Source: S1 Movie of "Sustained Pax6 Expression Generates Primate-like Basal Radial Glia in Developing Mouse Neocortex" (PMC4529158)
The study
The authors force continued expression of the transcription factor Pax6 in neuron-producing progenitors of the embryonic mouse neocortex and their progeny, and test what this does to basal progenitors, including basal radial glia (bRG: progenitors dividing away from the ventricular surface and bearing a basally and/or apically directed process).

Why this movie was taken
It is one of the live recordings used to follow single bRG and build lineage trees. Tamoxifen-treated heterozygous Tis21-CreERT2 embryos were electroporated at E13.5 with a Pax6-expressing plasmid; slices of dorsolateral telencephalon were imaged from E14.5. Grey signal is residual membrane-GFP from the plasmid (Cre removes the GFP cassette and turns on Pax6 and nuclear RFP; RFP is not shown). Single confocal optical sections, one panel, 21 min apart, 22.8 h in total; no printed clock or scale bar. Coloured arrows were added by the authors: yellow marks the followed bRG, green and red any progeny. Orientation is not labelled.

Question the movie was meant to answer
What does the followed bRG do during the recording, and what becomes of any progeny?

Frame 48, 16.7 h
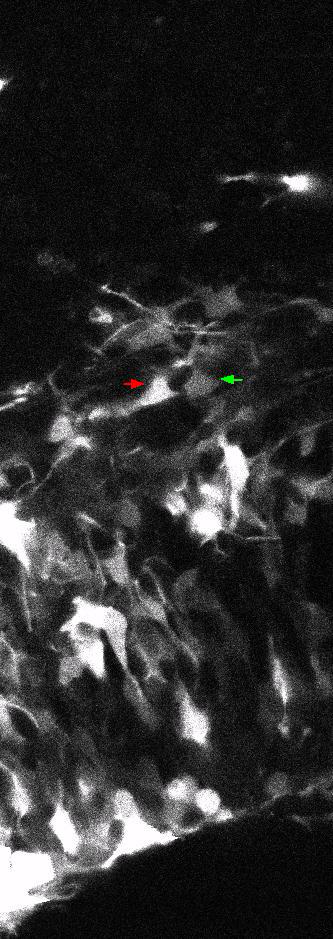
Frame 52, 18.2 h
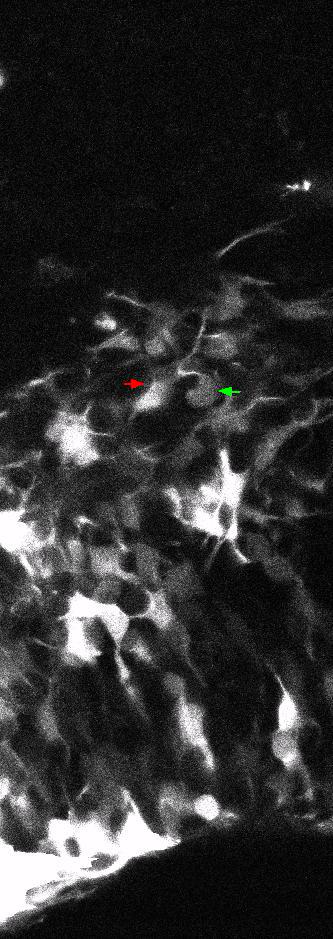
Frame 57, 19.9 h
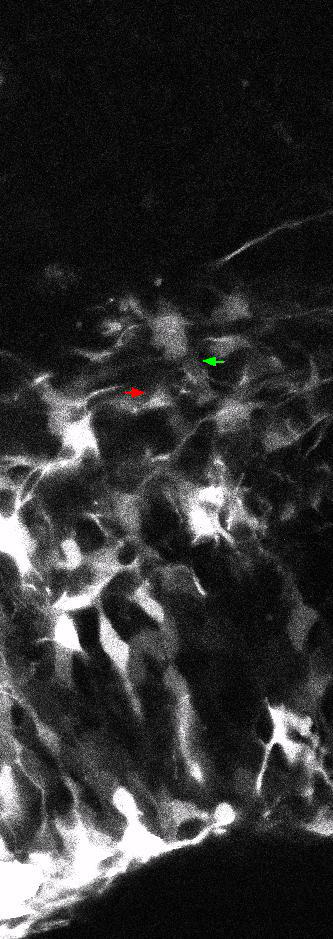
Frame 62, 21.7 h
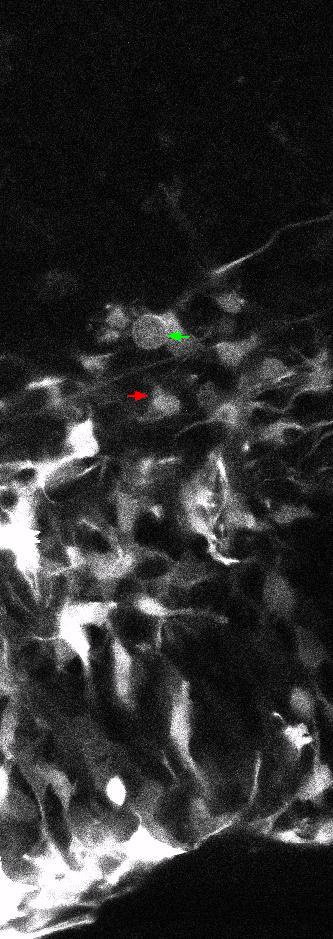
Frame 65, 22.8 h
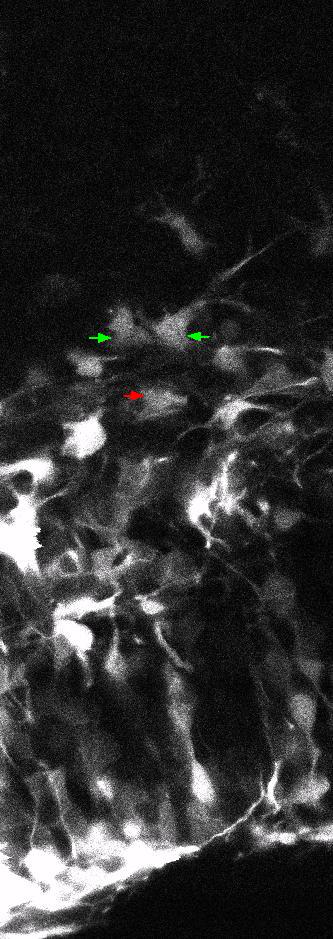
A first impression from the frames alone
One sister climbs basally and then probably rounds for mitosis; the other stays put and does not divide. Seen: after many hours beside its sister, the green-marked cell elongates along a basal process from 18.9 h. By about 20.7 h its mark lies roughly one and a half to two mitotic-cell widths more basal, and a smooth sphere is present there at 21.4-21.7 h. The mother rounded in place without an obvious jump. Known: mitotic somal translocation of bRG is a fast basal jump just before cytokinesis, whereas migrating neurons translocate but do not divide. Inference: this slower climb, finishing before rounding, may be a separate interphase or G2 relocation of a cycling progenitor. It could also help separate sisters with different proliferative behaviour. Weak link: the cell is narrow and dim at 19.9 h and merges with a pale cell at 20.7 h, so the tracked cell could have been swapped.

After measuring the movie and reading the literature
Dividing sister's apparent climb: already charted, poorly resolved
In this mouse brain slice the label on one daughter cell jumps about 20 µm outward within 1.4 hours, shortly before a cell there rounds up and disappears, but the pictures do not show the cell body crossing the gap, and the paper already charts this as a division and measures such pre-division jumps.

The decisive test, following one cell in depth with its nuclear label, cannot be run on this single-plane movie, and the tests that could be run did not show the cell body making the trip. That limits everything below.

The first reader saw one daughter of a Pax6-expressing basal radial glial cell climb towards the brain surface and then round for division while its sister stayed put, and proposed a relocation separate from the known pre-division jump.

The marked event is real. The green arrow moves 55 px vertically (about 19 µm if the pixel size was kept) between frames 55 and 59, at most 1.4 h, while the red arrow hardly moves. A sphere comparable to the dividing mother is present in frames 61-62 and gone in frame 63. Drift is too small to explain the shift.

The cell's journey is not secure. A pale cell occupies the destination from frame 50 or earlier. The green cell briefly connects to it through a bridge in frame 55, then dims while still low in frame 57. Intensity along the path shows a lower band fading and an upper one persisting, with nothing travelling between; one ventricular-zone cell covering a similar distance shows a clear moving peak. The mother divided into an obvious touching pair. Here no clear pair follows the sphere, and a blob near one 'granddaughter' arrow was present beforehand. A trailing strand in frame 58 and rising signal at the destination favour real movement. The authors had z-stacks and nuclear RFP. I put real movement with division at about one half.

If real, it needs no new category. The paper plots basal mitotic somal translocation of about 10-35 µm, and this move fits. It ends only two frames before visible rounding, with no marker for cell-cycle phase. Of three marked cells that can be judged before rounding, one has a climbing mark; the S1 mother and the S2 red daughter round in place. A fourth is too dim. Cause and mechanism are untested.

The paper already shows the event: S11 Fig uses these frames and names the red cell a neuron and the green cell a bRG that divides again. S10 Fig has a matching tree of 17.0 h, and one-sister trees also occur in control, 2 of 7 against 2 of 6. Human work describes jumping and stationary bRG divisions and discusses oRG migration apart from the jump.

Conclusion: the marked climb and division are in the source paper, the soma's passage is unresolved, and a separate interphase relocation is unsupported. What remains is a caution: this one lineage link cannot be verified from the released movie.

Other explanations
1. Identity swap (about 0.4): the green cell left the section and the sphere was P or another pale cell. For: P present from frame 50 or earlier; green remnant still low in frame 57 while P is enlarged; no travelling peak although the control cell shows one; S predates the sphere's loss; no clean daughter pair. Against: bridge in frame 55, strand in frame 58, P's rising signal, authors' access to z and RFP. The movie alone cannot decide.
2. Separate interphase or G2 relocation distinct from MST (about 0.04). For: the arrow arrives two frames before the sphere. Against: 21-min sampling, no cell-cycle marker, distance within the paper's MST range, 2 of 2 other judgeable cells round in place.
3. Tissue drift (about 0.01): shifts of at most ~0.6 px per frame in frames 50-61 and a stationary red mark.
4. Green cell migrated without dividing and a neighbour divided, a mix of real movement and swap (about 0.05): not excluded.

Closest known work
Nearest: PMC4529158 (opened, the source): same cell, same drawn division, basal MST measured in 20 Pax6 and 12 control bRG. Left as new: only this one cell's arrow speed and lead time, which the movie does not tie to a single cell.
PMC11098750 (opened by passages): live human fetal bRG; the majority of process-bearing cells perform MST and 25% divide stationary. Same pair of behaviours; differs in species and scale.
PMC7467727 (opened by passages): human oRG 'jump and divide'; mTOR appears to affect migration prior to and during mitosis without affecting the MST itself, although MST distance fell. So migration apart from MST has been raised; differs in species and perturbation.
PMC6710321 (opened by passages, review): MST as a rapid soma move just before cytokinesis, ROCK and myosin II dependent.
PMC5290330 (opened by passages): in human neuroepithelial cells the gap from apical nuclear arrival to cytokinesis varies up to 5.5 h (mean 91 min). Differs in cell type and direction; it shows only that arrival can precede division.

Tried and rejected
Summed signal as a mass-transfer test: not diagnostic, since P and a neighbour fluctuate as much. Threshold segmentation of the green soma: contaminated by a bright overlying process before frame 54, and by the strand in frame 58, so the intensity profile was preferred. Drift as the cause: rejected. S2 green daughter as a repeat: too dim. Mother as a second jumping cell: rejected; its centroid stays within x 144-163, y 368-379 over frames 1-13. Searches for interphase bRG translocation returned no dedicated paper, which does not show that none exists.

